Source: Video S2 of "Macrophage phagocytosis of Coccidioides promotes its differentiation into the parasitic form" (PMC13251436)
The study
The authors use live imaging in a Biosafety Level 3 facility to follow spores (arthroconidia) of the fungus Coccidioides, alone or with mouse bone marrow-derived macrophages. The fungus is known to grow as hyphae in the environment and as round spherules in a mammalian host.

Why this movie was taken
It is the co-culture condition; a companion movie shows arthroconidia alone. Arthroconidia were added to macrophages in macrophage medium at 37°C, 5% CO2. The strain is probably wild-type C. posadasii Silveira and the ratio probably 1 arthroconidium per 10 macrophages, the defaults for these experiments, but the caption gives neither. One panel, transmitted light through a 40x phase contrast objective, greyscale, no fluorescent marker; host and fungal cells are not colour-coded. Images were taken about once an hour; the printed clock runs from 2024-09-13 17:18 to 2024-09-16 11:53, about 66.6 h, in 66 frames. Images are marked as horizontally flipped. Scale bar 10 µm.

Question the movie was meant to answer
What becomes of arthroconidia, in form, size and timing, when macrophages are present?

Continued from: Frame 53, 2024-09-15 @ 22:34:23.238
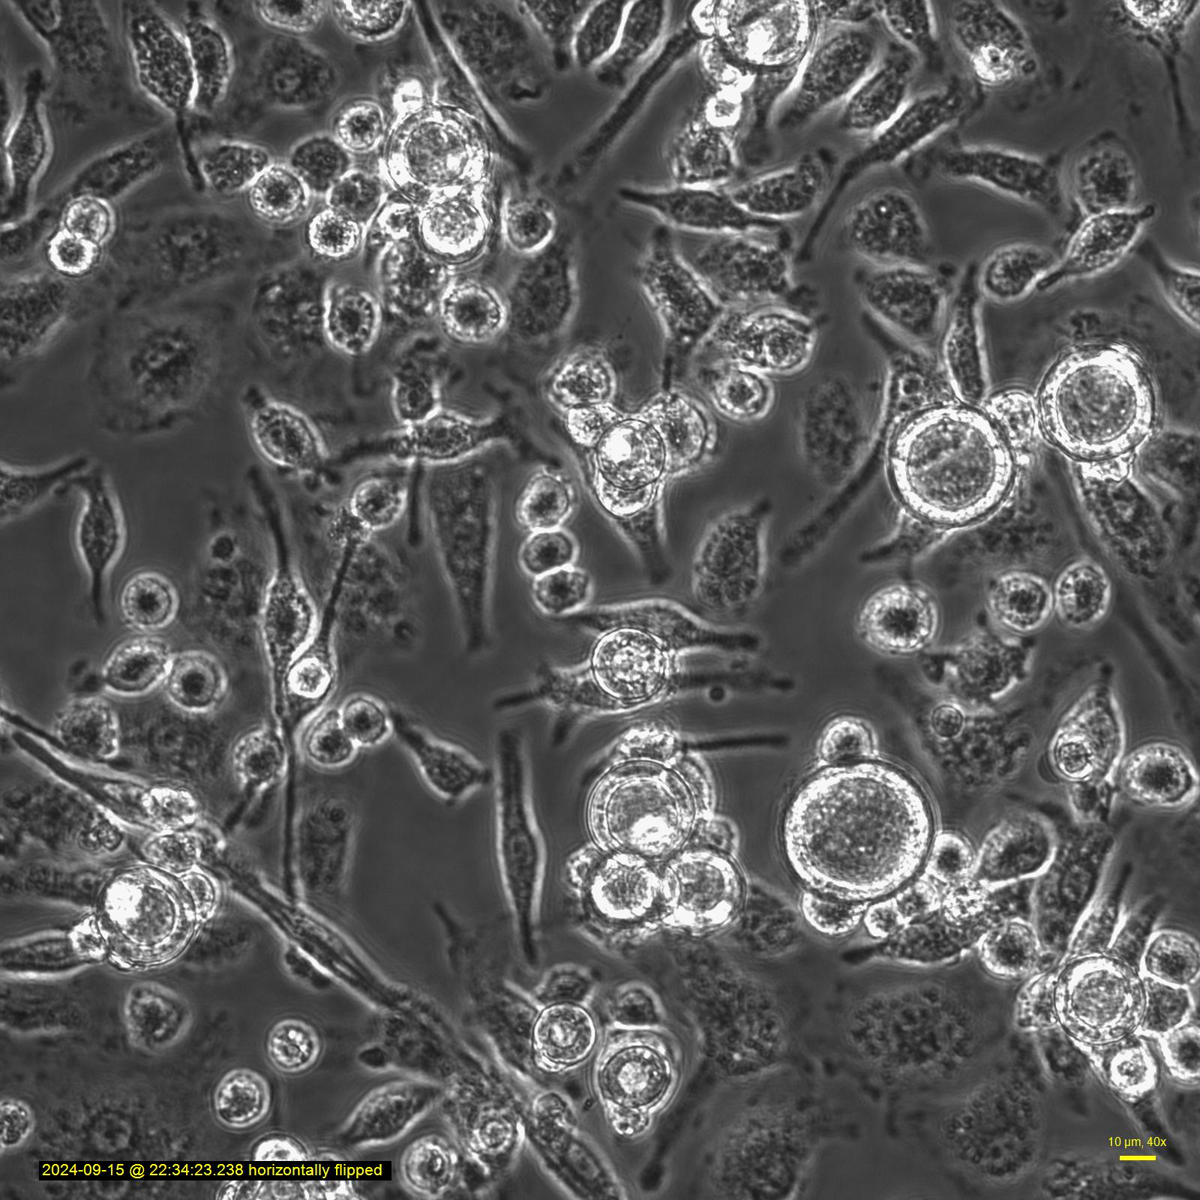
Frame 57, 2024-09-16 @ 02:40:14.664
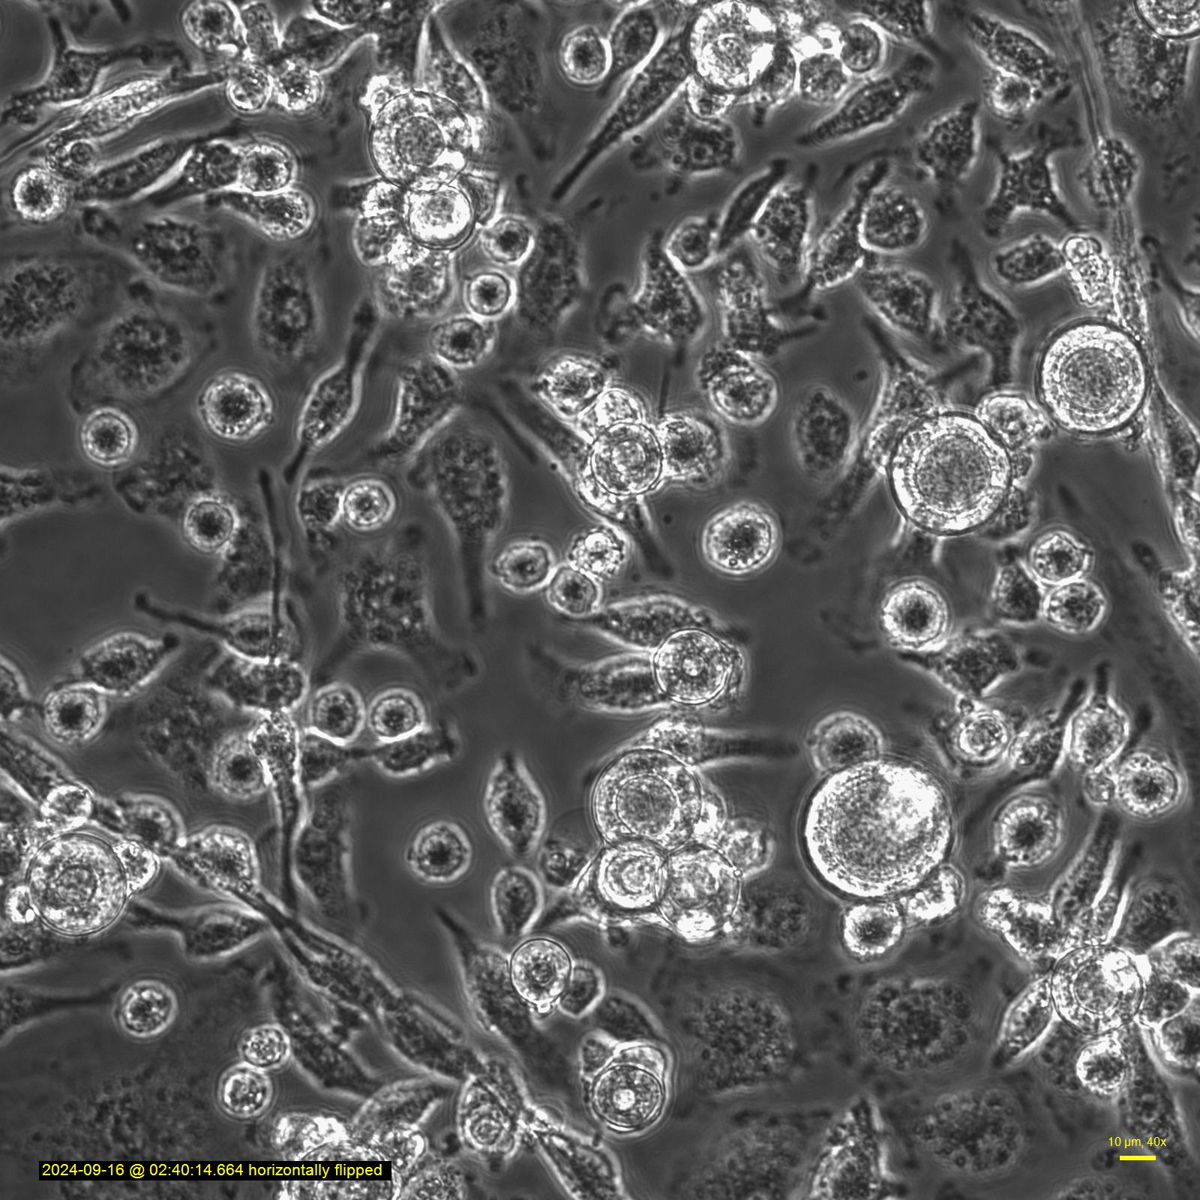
Further hyphae probably reach the field while the large spherules stay on a growth plateau through 57.4 h. By 01:38 a band of pale, parallel lines enters beside the upper paired spherule, and at 02:40 its lines run straight past a rounded macrophage and along the spherule's edge. Straight, parallel-sided lines of even width fit hyphae lying slightly above or below focus. Macrophages stretch along them, as they do along the earlier filament, which persists with cells lined along its length.

The largest spherule remains near 38–39 µm across and the neighbouring pair near 30–32 µm. Several smaller ones are near 17–22 µm, and one in the central cluster has grown slightly since 50 h, from about 17 to 19 µm. The plateau is therefore firm for large spherules but less certain for small ones. Hyphal growth beside them shows the medium still supports some fungal extension.

The diagonal line in the lower paired spherule is indistinct at 23:36, visible at 00:37 and 01:38, then gone, so a persistent septum is unlikely, although focus affects it. The largest gains a bright patch at 01:38, broader and off-centre by 02:40: a vacuole, condensed contents or an overlying cell. Endospores remain unseen.

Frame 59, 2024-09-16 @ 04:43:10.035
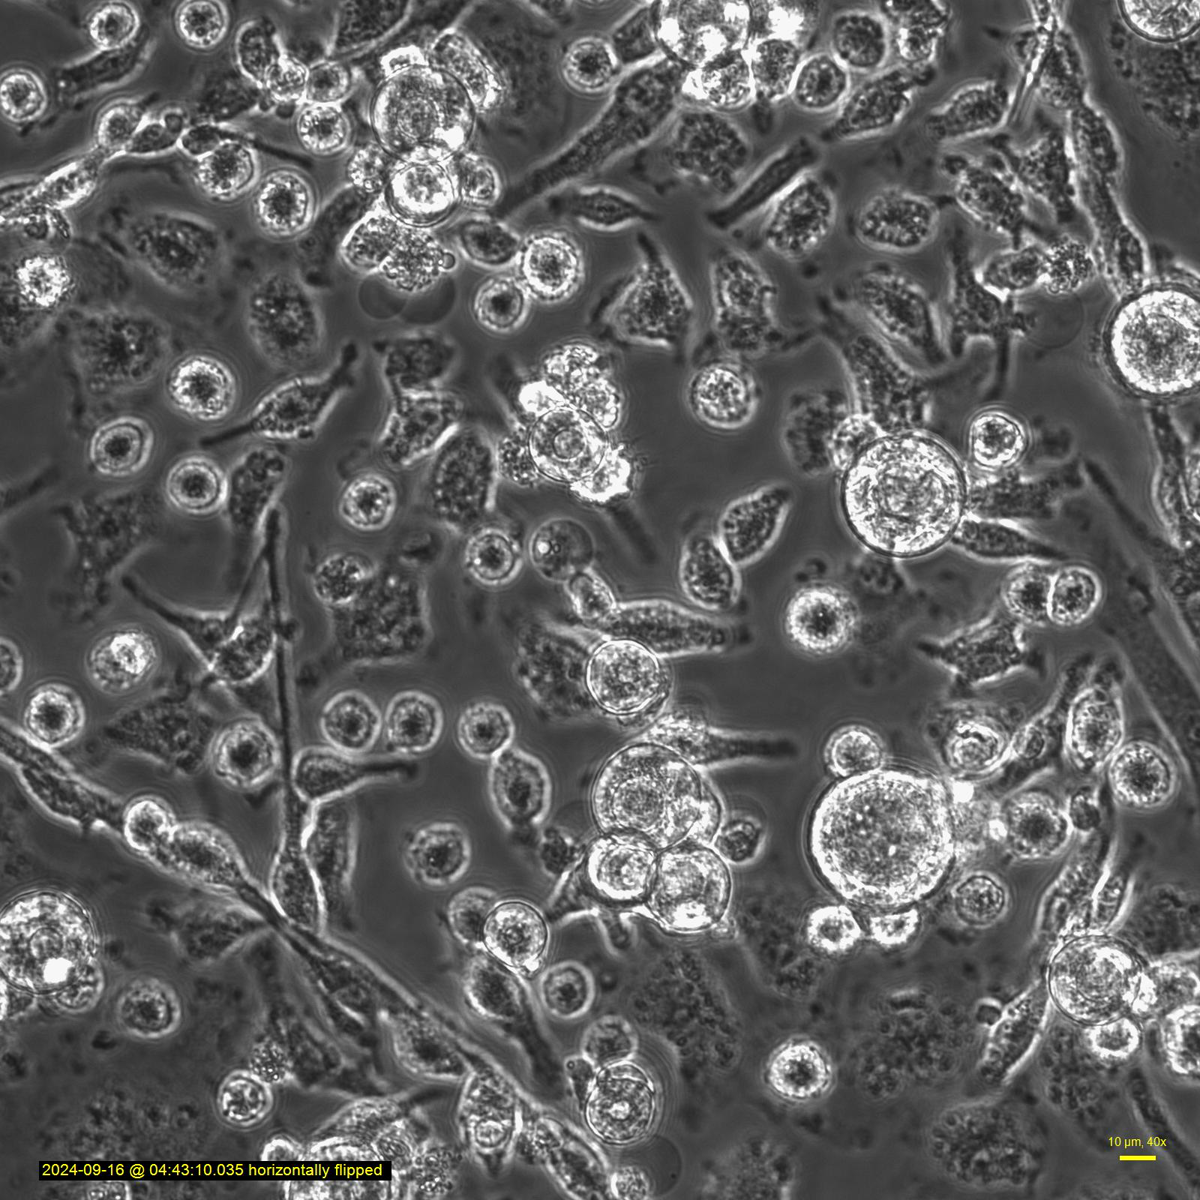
The spherules still are not swelling appreciably at 59.4 h, but the interior of one is being reorganised, and some macrophages touching the fungus now appear to be dying. The lower paired spherule stays near 32 µm. Its smooth core boundary persists to 03:41, then breaks into coarse, angular lines by 04:43, which could be early cleavage of the cytoplasm; refocusing or condensing contents remain possible, and no endospores are resolved.

The largest spherule's bright patch slides to its edge by 03:41 and lies outside by 04:43, while the spherule stays near 39 µm. An overlying host cell or debris moving off fits better than a vacuole or leaked contents.

Host cells around a smaller spherule become bright and ragged, and a pale, low-contrast round cell and smooth, balloon-like blebs appear elsewhere, some beside spherule clusters. These suggest lytic death, though its mechanism is unknown. Other macrophages remain spread, several of them drawn out along the hyphae like beads on a string. A new thin, straight filament enters near the upper spherule by 04:43. The paired spherules move apart, through host traction or perhaps pushed by the filaments growing past.

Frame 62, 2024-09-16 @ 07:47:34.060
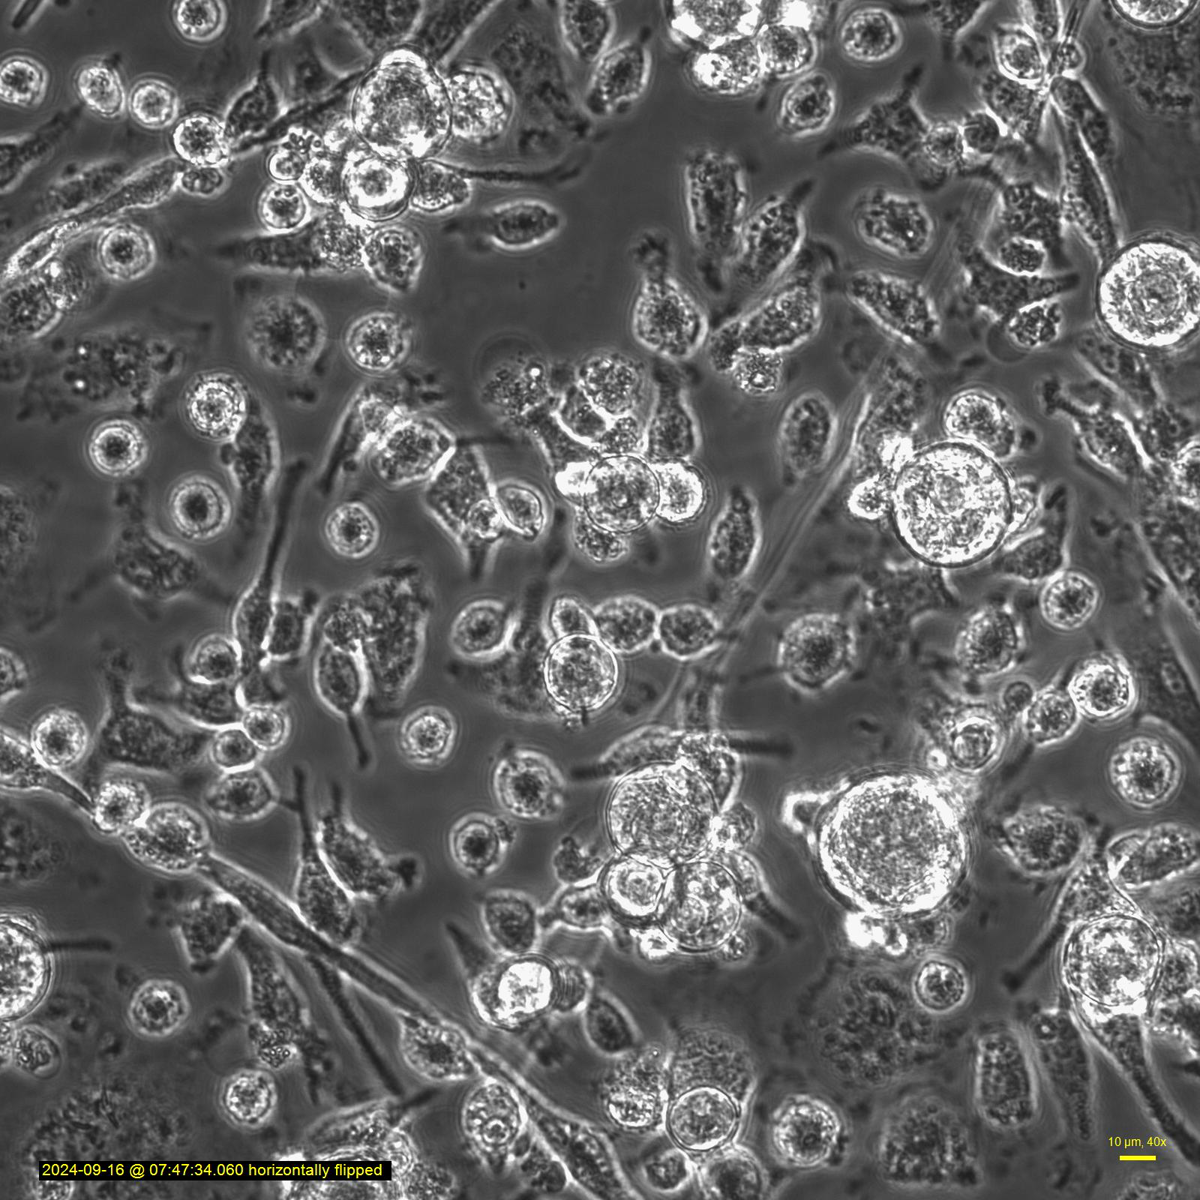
Hyphae keep extending among the plateaued spherules at 62.5 h, while lytic death of some macrophages is now better supported. A pale, parallel-lined band is visible near the upper spherule by 05:44, runs between the spherules by 06:46 and crosses much of the field. Its straight course and evenly spaced edges fit hyphae out of focus, several side by side, better than stretched host material. It lies over or under macrophages without being moved by them, which also favours stiff fungal walls.

Two transparent blebs beneath the upper spherule cluster give way by 05:44 to one balloon about 27 µm across, which fades to a faint outline by 06:46. Water entering through a failing host membrane would produce this, but the death pathway cannot be identified. Around the central smaller spherule, rounded, granular macrophages replace most of the bright, ragged cells, so contact is renewed despite losses.

The largest spherule stays near 39–40 µm, with a finely granular interior. The lower paired spherule, near 32 µm, becomes coarsely granular after its angular lines fade, weakening the cleavage reading. Endospores remain unresolved.

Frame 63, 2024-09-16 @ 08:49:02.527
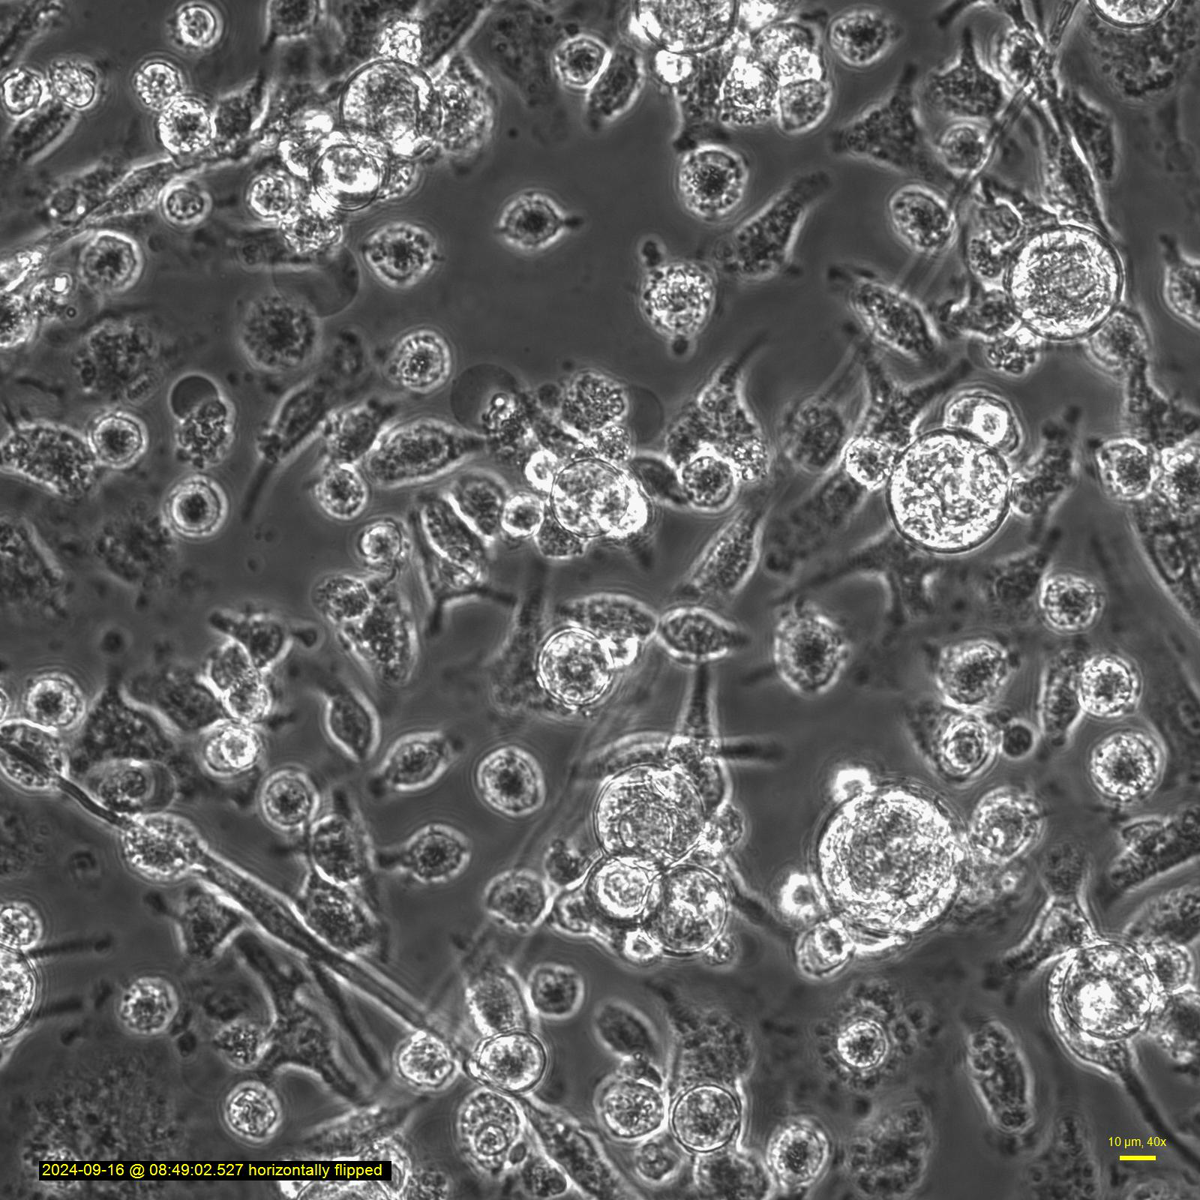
Lytic-looking death now spreads among the macrophages, while the spherules hold their size and two show coarser interiors at 63.5 h. Pale, almost transparent balloons about 15–20 µm across flank the cell cluster around the central smaller spherule, and a fainter one lies under the upper cluster. A smooth bleb of about 13 µm also bulges from a macrophage touching no obvious spherule, so direct contact may not be required; secreted factors, exhausted medium or long culture could contribute.

The largest spherule stays near 40 µm and the lower paired one near 33 µm. Their granules are now larger and more sharply separated by darker gaps, which could reflect vacuoles, lipid or early cytoplasmic partitioning, but focus may contribute and no discrete endospores are resolved.

The upper paired spherule, still about 30 µm, moves some 15 µm closer to its partner, reversing their separation and consistent with traction by attached macrophages. Small, rounded host cells still cling to the largest spherule without enclosing it.

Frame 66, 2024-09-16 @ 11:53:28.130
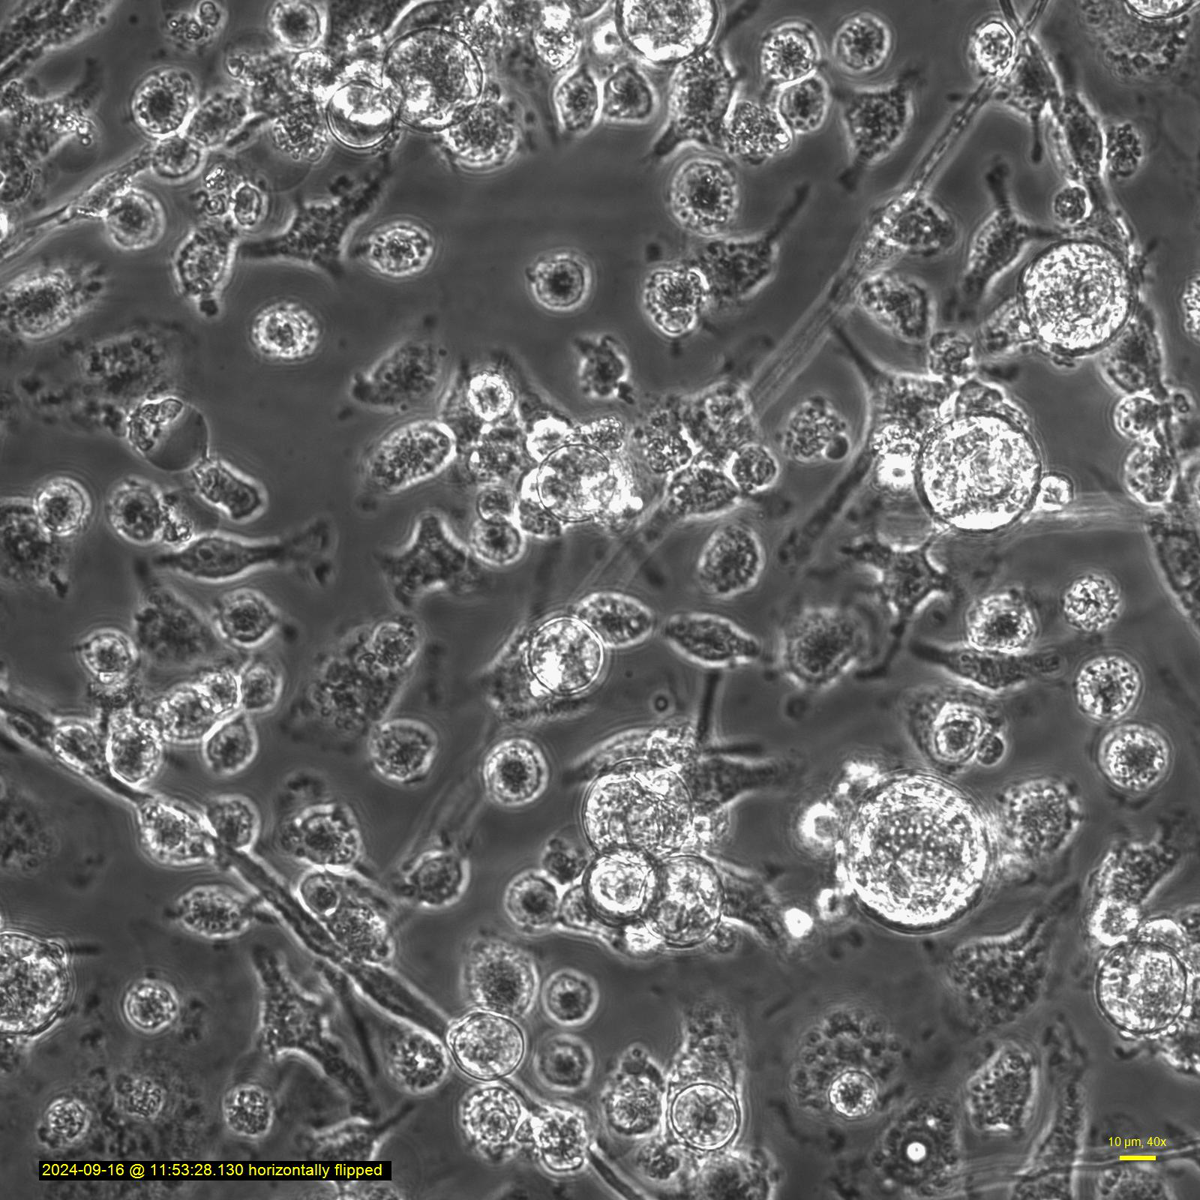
The largest spherule's contents are becoming more orderly as the movie ends (66.6 h), although no spherule visibly ruptures or releases endospores. It stays near 39–40 µm across, while granules discernible from 09:50 become evenly spaced bright dots about 3–4 µm apart by 11:53. Partitioning into young endospores would fit, but so would regularly spaced vacuoles or lipid droplets; no walls are resolved around the dots. The lower paired spherule, near 32 µm, shows curved internal lines too variable to prove cleavage.

Hyphae continue to arrive. Straight, parallel-lined bands cross beside the lower paired spherule by 10:52, and another filament runs in near a lower spherule, so polarised growth goes on among spherules that no longer enlarge.

The blebbing macrophage away from any spherule swells steadily, its balloon widening from about 14 µm at 08:49 to 18 at 09:50 and 22 by 11:53, its granules pushed aside. Gradual water entry into a dying cell fits, without obvious spherule contact. Many other macrophages still spread and crawl.

Overall, spherules were traceable inside macrophages from about 25–28 h, recognisable by about 35 h and reached roughly 18–40 µm, with hyphae joining them from about 50 h.

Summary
Coccidioides arthroconidia are taken up by crawling, dividing macrophages and grow inside and among them mainly as round spherules; hyphae arrive late. Sharp-walled spores lie within macrophage outlines from the first hours, and at 17–21 h one barrel is resolved loose in a vacuole. Rings of about 7 µm inside macrophages at 25 h swell evenly to 9 µm at 28 h and 15 µm at 35 h. The largest reaches about 38 µm by 49–50 h, probably through wall synthesis and water uptake. As spherules outgrow single phagocytes, macrophages wrap, crowd and release them repeatedly without visibly stopping growth. From about 50 h the large spherules hold their size while their interiors coarsen. From the same time blunt-tipped filaments about 3 µm wide enter at roughly 60 µm per hour, and macrophages line up along them. Some macrophages balloon as if lysing from about 59 h. No spherule visibly ruptures.

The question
With macrophages, the main outcome seen here is even growth into spherules: first rings at about 25 h (09-14 17:53), clear candidates at 35 h (09-15 04:07), fastest swelling at 38–49 h, and final diameters of roughly 18–40 µm at 66.6 h. Hyphae first appear about 50 h (09-15 19:29), from outside the view. In the spores-alone companion, spores swell and put out germ tubes by about 15–18 h, hyphae fill the field by about 35 h, and only one round cell of about 15 µm stands out. The pair therefore supports macrophages favouring spherules and delaying hyphae, although it is one field each. A conference abstract using the same design reports this effect and its need for contact [PMC11776725]. Gaps remain: no spore was followed continuously from barrel to spherule, the fraction converting is unknown, and evenly spaced dots in the largest spherule do not prove endospores.

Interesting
Spherules begin inside macrophages, yet one spore in a roomy vacuole rounds up and is then lost, while another stays 3–4 µm for a day. Phagosome conditions may decide between killing, dormancy and growth; this is a guess. Electron microscopy elsewhere also shows engulfed arthroconidia and developing spherules in macrophages by 48 h [PMC13462806]. Tracking wall-stained spores with a phagosome pH reporter would test it.

Large spherules stop enlarging near 50 h, although a small one still creeps from about 17 to 20 µm and hyphae extend quickly beside them. That weakens simple nutrient exhaustion and fits maturation or wall stiffening, without proving either. In macrophage-free spherule culture, growth continued until day 3, when endospore release began [PMC12077801]. Nuclear and wall dyes, with medium replaced at 48 h, would separate these.

Some macrophages swell into transparent balloons late, including one touching no obvious spherule. Lytic death is likely, its cause unknown. Elsewhere, macrophage death after arthroconidia depended partly on MLKL and little on gasdermins [PMC13462806]. Macrophage-only controls, propidium iodide and MLKL-deficient cells would test this here.

